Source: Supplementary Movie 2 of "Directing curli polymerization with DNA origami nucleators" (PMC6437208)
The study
The authors attach purified His-tagged CsgB, the minor curli subunit of Escherichia coli, to chosen positions on triangular DNA origami (edge about 120 nm, height about 1.5 nm), add soluble CsgA, the major curli subunit, which can assemble into amyloid fibrils, and study the assembly in vitro. No cells are present.

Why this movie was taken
To follow single CsgA fibrils in real time near a CsgB-carrying origami, with the triangle as a landmark. High-speed atomic force microscopy, tapping mode in liquid, on mica; 2.0 µM CsgA in 1×TAE with 12.5 mM Mg2+, pH 8.0. Single panel, no fluorescent marker; colour should show height (brighter is taller; no colour key is given). CsgB was designed to sit at the triangle's vertex, but it is not marked and which corner carries it is not stated. About 6 s per frame, about 2.5 min in total; printed frame numbers run from 37 to 63. Field stated as 350 nm × 350 nm; scale bar 100 nm.

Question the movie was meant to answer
Where do CsgA structures appear over time, and how do they change in length and position relative to the origami triangle?

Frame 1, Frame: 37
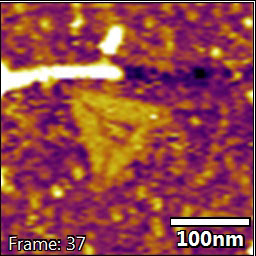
This is a purified, cell-free version of curli assembly. In *E. coli*, CsgA is secreted unfolded, and the membrane-associated minor subunit CsgB templates its folding into β-rich amyloid; the fibril end then recruits and converts further CsgA. Here a DNA origami triangle replaces the cell surface, holding His-tagged CsgB at a designed vertex while 2 µM CsgA is supplied in solution. Magnesium probably bridges the DNA to the negatively charged mica. The experiment asks whether CsgA structures arise or extend at that vertex, or form elsewhere and merely settle nearby.

Assembly is already under way. The triangle lies flat and intact, its three arms enclosing a central opening. A much taller rod, most likely a CsgA fibril or bundle, enters from beyond the field and runs about 150 nm to a blunt end just outside the upper arm, passing close to one corner without clearly joining it. A separate compact mass, about 35 nm long, sits near that end and could be an oligomer or short fibril. Small globules on the mica may be adsorbed CsgA, but height alone cannot identify them, nor the speck near another corner as CsgB. The low strip beyond the rod's tip is probably a scan-line levelling artefact, not depleted protein. One frame cannot show where the rod began or whether it is growing.

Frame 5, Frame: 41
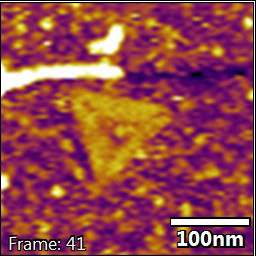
The compact CsgA-like mass beyond the fibril's tip has gained material, while the large fibril itself is not elongating. Over frames 37 to 39 the mass barely changes. By frame 40 it carries a side lobe roughly 15 nm long, set at an angle to its original axis, and it keeps that elbow in frame 41. Such a step, within about 6 s, could be a burst of subunit addition at one end; high-speed AFM elsewhere has shown curli fibrils growing in bursts separated by pauses. The bend equally allows an oligomer or second short fibril landing against it.

A second tall structure has become established at the field edge, level with the triangle's lower half, but its origin lies out of view.

The big fibril's tip has not moved, so its end is paused or blocked. No lasting tall structure appears on the origami, and the speck near its corner was gone by the next frame, which argues against stable CsgB there.

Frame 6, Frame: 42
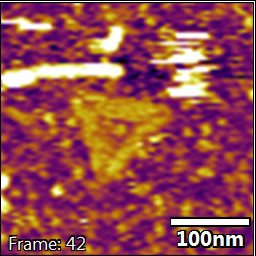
Tall material has arrived close to the triangle corner that lies beyond the large fibril's tip, called the far corner from here on. Within one ~6 s frame it covers about 80 nm by 50 nm, where frame 41 showed only low globules and a brief speck. That is too much to explain by monomers adding to a local seed, so a preformed CsgA fibril or aggregate probably came in from solution. Its offset, broken scan lines suggest it is loosely held and swinging or being pushed by the tip as it is scanned, so its true length and shape cannot be read yet. Its nearest part is roughly 20 nm from the corner and most of it lies over bare mica. CsgB there could be tethering it, but a chance landing on mica looks the same; staying put over later frames would favour capture. A second tall streak, also thin and broken, has appeared at the field edge above the large fibril, so more than one mobile CsgA structure is reaching the surface at once.

The large fibril's tip is still stalled. The angled mass has not extended, and one limb now reads lower, so its earlier gain may be partly reversible attachment rather than growth. The origami is intact.

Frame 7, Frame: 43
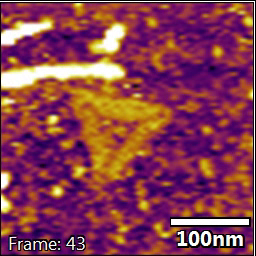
The CsgA-like material near the far triangle corner has detached or been swept away within one ~6 s frame, leaving only low globules on the mica. That weakens the idea of capture by CsgB at this corner: a stable CsgB–CsgA contact would be expected to hold it, and it never clearly touched the DNA. A preformed aggregate that touched down briefly, perhaps dislodged by the scanning tip, fits better. The corner itself is intact, so the visit neither pulled away DNA nor left a tall seed behind.

The other new arrival, at the field edge above the large fibril, has gone from a broken streak to a continuous, tilted rod reaching about 70 nm into the field, probably a fibril. Its inner tip has barely advanced, so it has come into firmer contact with the mica rather than grown by subunit addition. One frame of clean contact does not show that it is anchored.

The large fibril's tip remains stalled, and the angled mass keeps its elbow without clear extension.

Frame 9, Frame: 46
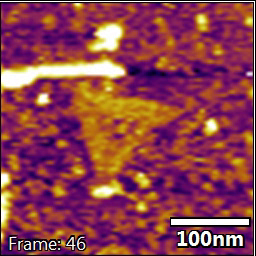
A compact CsgA-like mass has appeared just outside the triangle's lower corner, the best candidate so far for vertex-associated assembly. Only low globules lay there in frame 43. Frame 44 is missing from the movie, so arrival falls within a ~12 s window; by frame 45 a tall particle just under 30 nm long is present, and in frame 46 it remains in nearly the same place. It lies crosswise to the vertex, which meets its side rather than an end. A tapered extension toward the far-corner side adds about 10 nm, too little and too brief to call elongation. CsgB at this vertex could be holding an oligomer or have nucleated a short fibril, but a preformed particle adsorbing to the mica looks the same. Continued anchorage with extension would favour a growth-competent fibril.

The tilted fibril above the large one is gone by frame 45, so it was only weakly attached and has detached or slid out of view. The large fibril's tip stays stalled, and the angled mass changes outline without lengthening, perhaps rocking on the mica.

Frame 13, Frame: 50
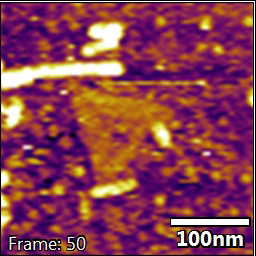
The short fibril at the lower vertex is now elongating from one end, as expected if soluble CsgA is being converted and added at a fibril tip. The end pointing toward the field edge stays fixed to within about 2 nm, while the end pointing toward the far-corner side advances: the rod goes from just under 40 nm (frames 46–47) to 40–45 nm (48–49), then about 60 nm in frame 50. That last jump is roughly 3 nm per second. A pause followed by a burst resembles the asymmetric growth known elsewhere, where CsgA fibrils extend from both ends but one pole is much faster [PMC10192328], although end-joining of a small oligomer could make the same jump. The vertex meets the side of the rod, and neither end is seated on it. Persistent contact plus growth keeps CsgB here possible but does not show that CsgB nucleated the fibril.

A second particle has settled against the arm near the far corner since frame 47, possibly the one previously nearby on mica. It reaches roughly 30 nm by frame 48, then holds; its abrupt arrival favours docking over nucleation.

The angled mass's lower limb sticks out about 10 nm further, while the large fibril's tip remains stalled. A tall compact mass also appears at the field edge, on bare mica level with the corner nearest the large fibril's shaft.

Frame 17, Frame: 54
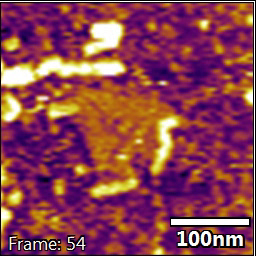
The fibril beside the far triangle corner is now the most active one, lengthening in steps from roughly 35 nm to 80 nm by frame 54. Its corner end first gains a short bend in frame 51, then holds. Its opposite end barely moves until frame 52, then advances about 15 nm per frame alongside the arm. Gain at both ends over successive frames fits CsgA adding to growing tips, although oligomers joining end to end remain possible. Even if it arrived as a docked particle, it was competent to elongate.

Meanwhile the lower-vertex fibril has paused near 60 nm. A third rod, about 40 nm long, appears abruptly in frame 53 and shifts about 13 nm to touch the arm near the remaining corner, suggesting landing and docking. Another short rod, under 20 nm, appears in frame 54 on mica above the large fibril's outer part. With material near all three corners, proximity alone cannot identify the CsgB site.

The large fibril's tip is still stalled, but its shaft has become kinked and constricted, probably strained or a rearranging bundle; breakage is not established.

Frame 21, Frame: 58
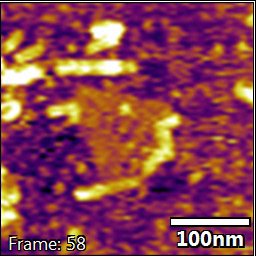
The large fibril now looks severed at its weakened kink. It is continuous through frame 56, but frames 57 and 58 show a gap of about 10–15 nm at mica height. Internal strain or tip force are both plausible causes. Of the two short rods beside the gap in frame 58, one was already there before the break; the other is new and about 40 nm long, too long to be simply the piece missing from the gap, so it probably landed. The long-stalled tip then gains a lower extension of roughly 15 nm while the segment's broken end holds still, so the segment has not simply slid. A burst of growth or docking of an oligomer would fit, but this is one frame only.

The lower-vertex fibril has resumed growth, from about 60 to just over 80 nm, but at its other end. The end facing the field edge, fixed until frame 55, advances about 20 nm over frames 56–58, while the end that grew earlier moves only 2–3 nm. CsgA can therefore add at both tips at different times, in keeping with the fast and slow poles known elsewhere [PMC12345197].

The far-corner fibril forks in frame 55, then reads as a zigzag of about 110 nm by frame 58; angled attachment of a second segment fits better than smooth tip growth. The third rod gains a lasting side limb in frame 56. A small particle lands on the origami's upper arm in frame 57 and stays. Growth at several sites still cannot reveal which corner carries CsgB.

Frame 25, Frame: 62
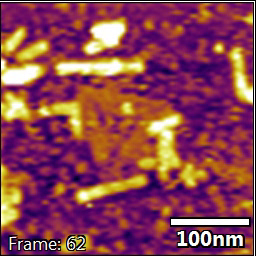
The severed large fibril is growing again at its long-stalled tip. The 15 nm extension seen in frame 58 persists and gains about 10 nm more in small steps, while the broken end stays fixed and the gap stays open. CsgA is therefore probably adding at one end only, and the fresh break has not become an active end within these ~24 s.

The far-corner zigzag was less firmly joined than it looked. In frame 59 its outer limb is lost, leaving a short separate piece that stays near the shaft and is nearly touching it by frame 61. The shaft itself now extends straight past its former bend, its lower end advancing about 20 nm by frame 61. Its corner segment lengthens inward over the origami arm to about 45 nm, making a T by frame 62. A small branched cluster also builds up on mica nearby.

The third rod's side limb lengthens gradually from about 27 to 45 nm. The lower-vertex fibril switches back to its first active end, gaining about 9 nm by frame 60, then pauses near 90 nm. A gap now separates it from the triangle, but the rod has not moved: the last 20 nm or so of the DNA vertex no longer stands out from the mica, perhaps worn away or lifted by scanning. Mica contact alone may therefore hold the fibril, which weakens the case for CsgB anchorage. A 60 nm limb at the field edge appears whole in frame 60, so it probably landed or swung down.

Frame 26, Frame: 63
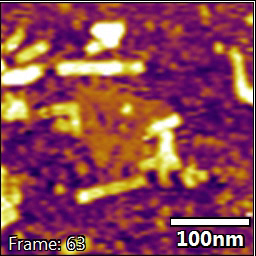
CsgA assemblies are now becoming more branched, mainly through new side contacts. Beside the far corner, the short piece that was already nearly touching the shaft is now continuous with it, its outer end nearly fixed. A few subunits or an oligomer could have filled the narrow space, or the pieces could have shifted into contact; the earlier loss of a limb here warns that such joints may be weak. The third rod also gains a lower side arm of about 25 nm, turning its elbow into a hook. Its arrival in one ~6 s frame favours docking over monomer addition, but there is no later frame to test persistence.

The lower-vertex fibril stays near 90 nm, and the severed fibril's new tip segment persists without further gain, its gap still open. These pauses fit intermittent tip growth. With assemblies beside several corners and on bare mica, this movie supports elongation near the origami but cannot establish CsgB-directed nucleation.

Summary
In curli biogenesis, membrane-associated CsgB templates the folding of secreted CsgA into β-rich amyloid, and fibril ends then convert more CsgA. Here a DNA origami replaces the cell surface. At frame 37 (0 s) one large fibril or bundle already lay near the triangle, its tip stalled. Tall material touched down near the far corner in frame 42 (~30 s) and left by frame 43, showing that assemblies in solution land and detach. A particle just under 30 nm long appeared by the lower vertex by frame 45 (~48 s). It became a rod that lengthened at one end to about 60 nm by frame 50 (~78 s), at the other end to about 82 nm by frame 58 (~126 s), and at the first end again to about 90 nm by frame 60, then paused. The far-corner fibril grew from about 35 to 80 nm by frame 54, then lost and gained limbs. A third rod docked near the remaining corner in frames 53–54. The large fibril broke at a kink in frame 57 (~120 s), and its stalled tip then gained about 25 nm. By frame 63 (~156 s) several assemblies were branched.

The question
The movie answers this partly. CsgA structures appear beside all three corners, on the origami arm and on bare mica. The clearest elongation is at the lower vertex (frames 45–60): the rod keeps its place while its two ends advance in turn, in bursts separated by pauses. The far-corner fibril lengthens in frames 51–54, and again from frame 59, when it also reaches over the arm. Other pieces arrive whole, shift or detach (42–43, 53). The authors list this as a typical "departure" movie, but which corner carries CsgB, and whether it nucleated any fibril, cannot be read from it. The site is unmarked. The lower vertex meets the rod's side, not an end, and by frames 60–63 that vertex is no longer resolved although the rod has not moved. There is no CsgB-free control, and in the paper's wider-field movie at the same CsgA concentration rods also form and branch away from any triangle.

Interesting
First, the lower-vertex fibril grows at both ends, but not at the same time (frames 46–50, 56–58, 58–60). Elsewhere CsgA fibrils have a fast and a slow pole [PMC10192328]; alternating bursts could reflect two poles that pause independently, or oligomers joining at either end. The switch is clear, the cause is not. Faster imaging of many isolated fibrils at several CsgA concentrations would separate these.

Second, the large fibril's tip restarted right after the shaft broke (frames 57–62), while the segment's fresh end stayed inactive. Breakage might relieve strain that blocked growth, or the timing may be coincidence; the fresh end may be a slow pole or damaged. Confidence is low, from one event. Cutting fibrils with the AFM tip and measuring both ends, with and without soluble CsgA, would test it.

Third, CsgA assemblies develop elbows, a T and a hook (frames 54–63). These could be docked fibrils or secondary nucleation on fibril sides. The geometry is clear, but the cause is not; abrupt arrivals favour docking, while gradual lengthening of limbs shows they can then grow. Two-colour CsgA added in sequence, or filtering out preformed oligomers, would help.

Fourth, a small particle lands on the upper arm in frame 57 and stays through frame 63 without elongating. It could be an inactive oligomer bound to DNA. Confidence in its identity is low. CsgB-free origami and labelled CsgA would help identify it.

